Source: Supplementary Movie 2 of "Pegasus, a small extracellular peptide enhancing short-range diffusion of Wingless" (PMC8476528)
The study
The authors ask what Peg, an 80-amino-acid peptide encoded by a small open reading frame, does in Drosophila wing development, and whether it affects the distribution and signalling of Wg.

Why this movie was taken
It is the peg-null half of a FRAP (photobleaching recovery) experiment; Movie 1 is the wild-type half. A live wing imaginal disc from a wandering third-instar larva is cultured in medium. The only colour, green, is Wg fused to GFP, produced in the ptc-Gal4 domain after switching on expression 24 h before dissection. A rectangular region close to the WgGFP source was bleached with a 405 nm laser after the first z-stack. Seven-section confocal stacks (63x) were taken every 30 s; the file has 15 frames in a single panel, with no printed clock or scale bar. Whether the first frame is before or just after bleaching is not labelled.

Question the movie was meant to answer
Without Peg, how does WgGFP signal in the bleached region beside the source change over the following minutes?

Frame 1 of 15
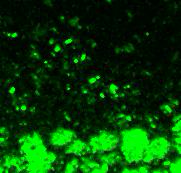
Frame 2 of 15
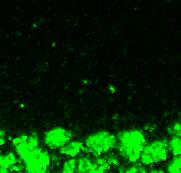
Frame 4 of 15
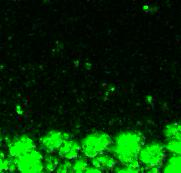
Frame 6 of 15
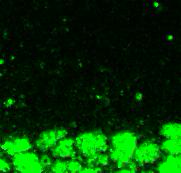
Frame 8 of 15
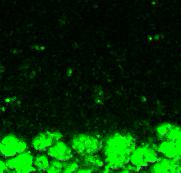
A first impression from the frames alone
Many 'transient' puncta may be one tissue-fixed site that flickers through the whole movie. By eye, after allowing for the slow drift of the producers, signal recurs at nearly the same place relative to the largest producer. A very bright punctum is there before bleaching (frame 1), a survivor in frames 2-4, a faint patch in 5-6, a bright pair or fuzzy patch in 7-8, a faint cluster in 9-10, a compact bright spot in 11, a blur in 12-13, a bright pair in 14 and an elongated spot in 15. My notes described these mostly as separate short-lived puncta. A single retained endosome cluster or surface hotspot, moving in and out of the sections or splitting and regrouping, fits better than independent arrivals and losses. If so, net turnover in the peg-null tissue is lower than I said, and Wg may be held at privileged sites. Identity across 30 s gaps is inferred; a random recurrence is possible.

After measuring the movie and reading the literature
One spot keeps relighting beside the Wingless source
After correcting for drift, one small patch of receiving tissue in a peg-null wing disc holds Wingless-GFP specks in all 15 frames, far more than chance, but it accounts for only 23 of the 107 specks counted after bleaching, and what holds the protein there is untested.

The decisive tests of cause cannot be run here: there are no unprojected stacks, no membrane or endosome marker, and one movie per genotype. What follows concerns one site in one peg-null disc, with one wild-type movie for comparison.

Wingless leaves its producing cells and collects in bright specks in and on neighbouring cells. The first reader suspected that many short-lived specks are one tissue-fixed site seen repeatedly.

The site is real. The tissue slides about 28 pixels left and 9 down; I aligned all frames on the producers. About one producer width from the source, a speck lies within 8 pixels of one position in 15 of 15 frames. In a window free of edges it scores 13 of 14 post-bleach frames, against a randomised 95% limit of 8, and 8 of 8 in frames 8-15, so it is not only the early survivor. No position does this without alignment or once the site is cut out, though some weaker recurrence remains there. The post-bleach pattern moves with the tissue, not the camera image. But 'many' is too strong: the site holds 23 of 107 specks, and 10 of 30 bright ones. Elsewhere, recurrence fades and is gone by a lag of 11 frames.

'One retained object' is not shown. Up to four specks share the site, and its total signal rises as well as falls. A compartment with several moving specks, perhaps one Wingless-loaded cell, fits better; cell identity and endosomes are inferred. About a third of the site's contrast survived the bleach, so retained protein contributes. The later flashes could be refocusing, depth exchange or arrival.

Lower turnover as a peg-null property is not supported. Wild type shows similar tissue-wide recurrence, without a dominant site (13 of 14, p=0.24). There, the pattern at 3-7 pixels is lost at bleaching (r=0.04), then exceeds chance in 13 of 13 later frames. Against a strong reading, individual specks do not return at the finest scale (3 of 13 frames), coarser structure survived the bleach, and in peg-null tissue outside the site the 3-7 pixel link does not clearly outlast control for survivors (0.12 against a randomised maximum of 0.16). Reversible darkening of GFP is untested.

The paper gives averaged recovery and whole-region fits. Fig. 4, Fig. 5, Fig. S5 and the searched supplements show no site analysis. The nearest work I opened, stable Frizzled puncta in pupal wings (PMC3094756), has the same idea for other proteins. What is left as new is modest: one persistent Wingless-holding site, and partial pattern return in one wild-type movie. The raw stacks of the authors' other discs, scored the same way, would decide it.

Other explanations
1. One physical object flickering through focus (the first reader's favoured form), about 0.15. For: usually one dominant peak within about 10 px. Against: two to four separated peaks in most of frames 3-10, and integrated signal twice as high in frame 7 as in frame 2. Focus cannot be excluded.
2. A place refilled by independent arrivals, alone about 0.1. For: in wild type, where the 3-7 px pattern is lost at frame 2 (r=0.04), it returns. Against at this site: a clear survivor in frame 2, and bright flashes in frames 2-4 at the same place.
3. Recovery of GFP from a reversible dark state, or exchange from unbleached depths of the same cell, about 0.05-0.1 as the main cause. For: the wild-type spot at x=115, y=97 goes 128.6, -0.1, 26.4, 47.2, 6.0. Against: does not explain flashes in frames 11, 14 and 15. No test is possible here.
4. Random recurrence, drift, image-fixed or codec artefact: under 0.05.

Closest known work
Nearest: PMC3094756 (opened at passages): Frizzled and Flamingo puncta in pupal wings persist for hours and hold a large stable fraction by FRAP. Same: stable places seen by live imaging and FRAP. Different: junctional polarity proteins, not the Wg ligand; pupal wing; hours.
PMC8476528 (source, opened): averaged recovery and a fitted immobile fraction, no sites.
PMC4216105, Cow (opened at passages): GFP-Wg FRAP in wing discs; states that puncta in receiving cells represent internalised Wg; no site tracking in the passages read.
PMC7725503 (opened at passages): Wnt3EGFP FRAP in zebrafish, mobile fraction 0.3-0.4; bulk only.
PMC7438014, Klp98A (opened at passages): Wg puncta are distributed apical to basal and transported; mainly producing cells.
PMC8376250 (opened at passages): regulated Wg delivery; nothing on site dynamics found in the passages read.
Left as new: one Wg-holding site followed for 15 frames in a receiving field, and partial return of the coarse pre-bleach pattern in one wild-type movie. Kicheva 2007 was not available to open.

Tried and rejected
Sequential phase correlation gave a wrong vertical drift; replaced in a check. The first field-wide scan and implant control admitted source-fringe and edge hits; both superseded by a check. In a check wild type was not significant with 7 px windows, nor mostly at 5 px in frames 8-15. Field-wide focus change as the cause of flicker: no link to other puncta.
Other single peg-null sites: not significant in a check (p>=0.55); x=60, y=43 reaches 8 of 14, p=0.004, only after the main site is cut out. The left-edge cluster near x=25 recurs by eye but leaves the frame and was not tested.
Wild-type spot x=115, y=97 returned to about zero in frames 10, 11 and 15, and wild-type lag-11 recurrence is not significant (p=0.06-0.30).
Dropped from my first version: that signal returns to old places 'in both genotypes'. The frame-2-controlled test supports it in wild type and, without the main site, only at 1.5-3.5 px in peg-null (0.13, null max 0.09; 6 of 13 frames).
A peg effect: not testable, one movie per genotype and different display contrast.

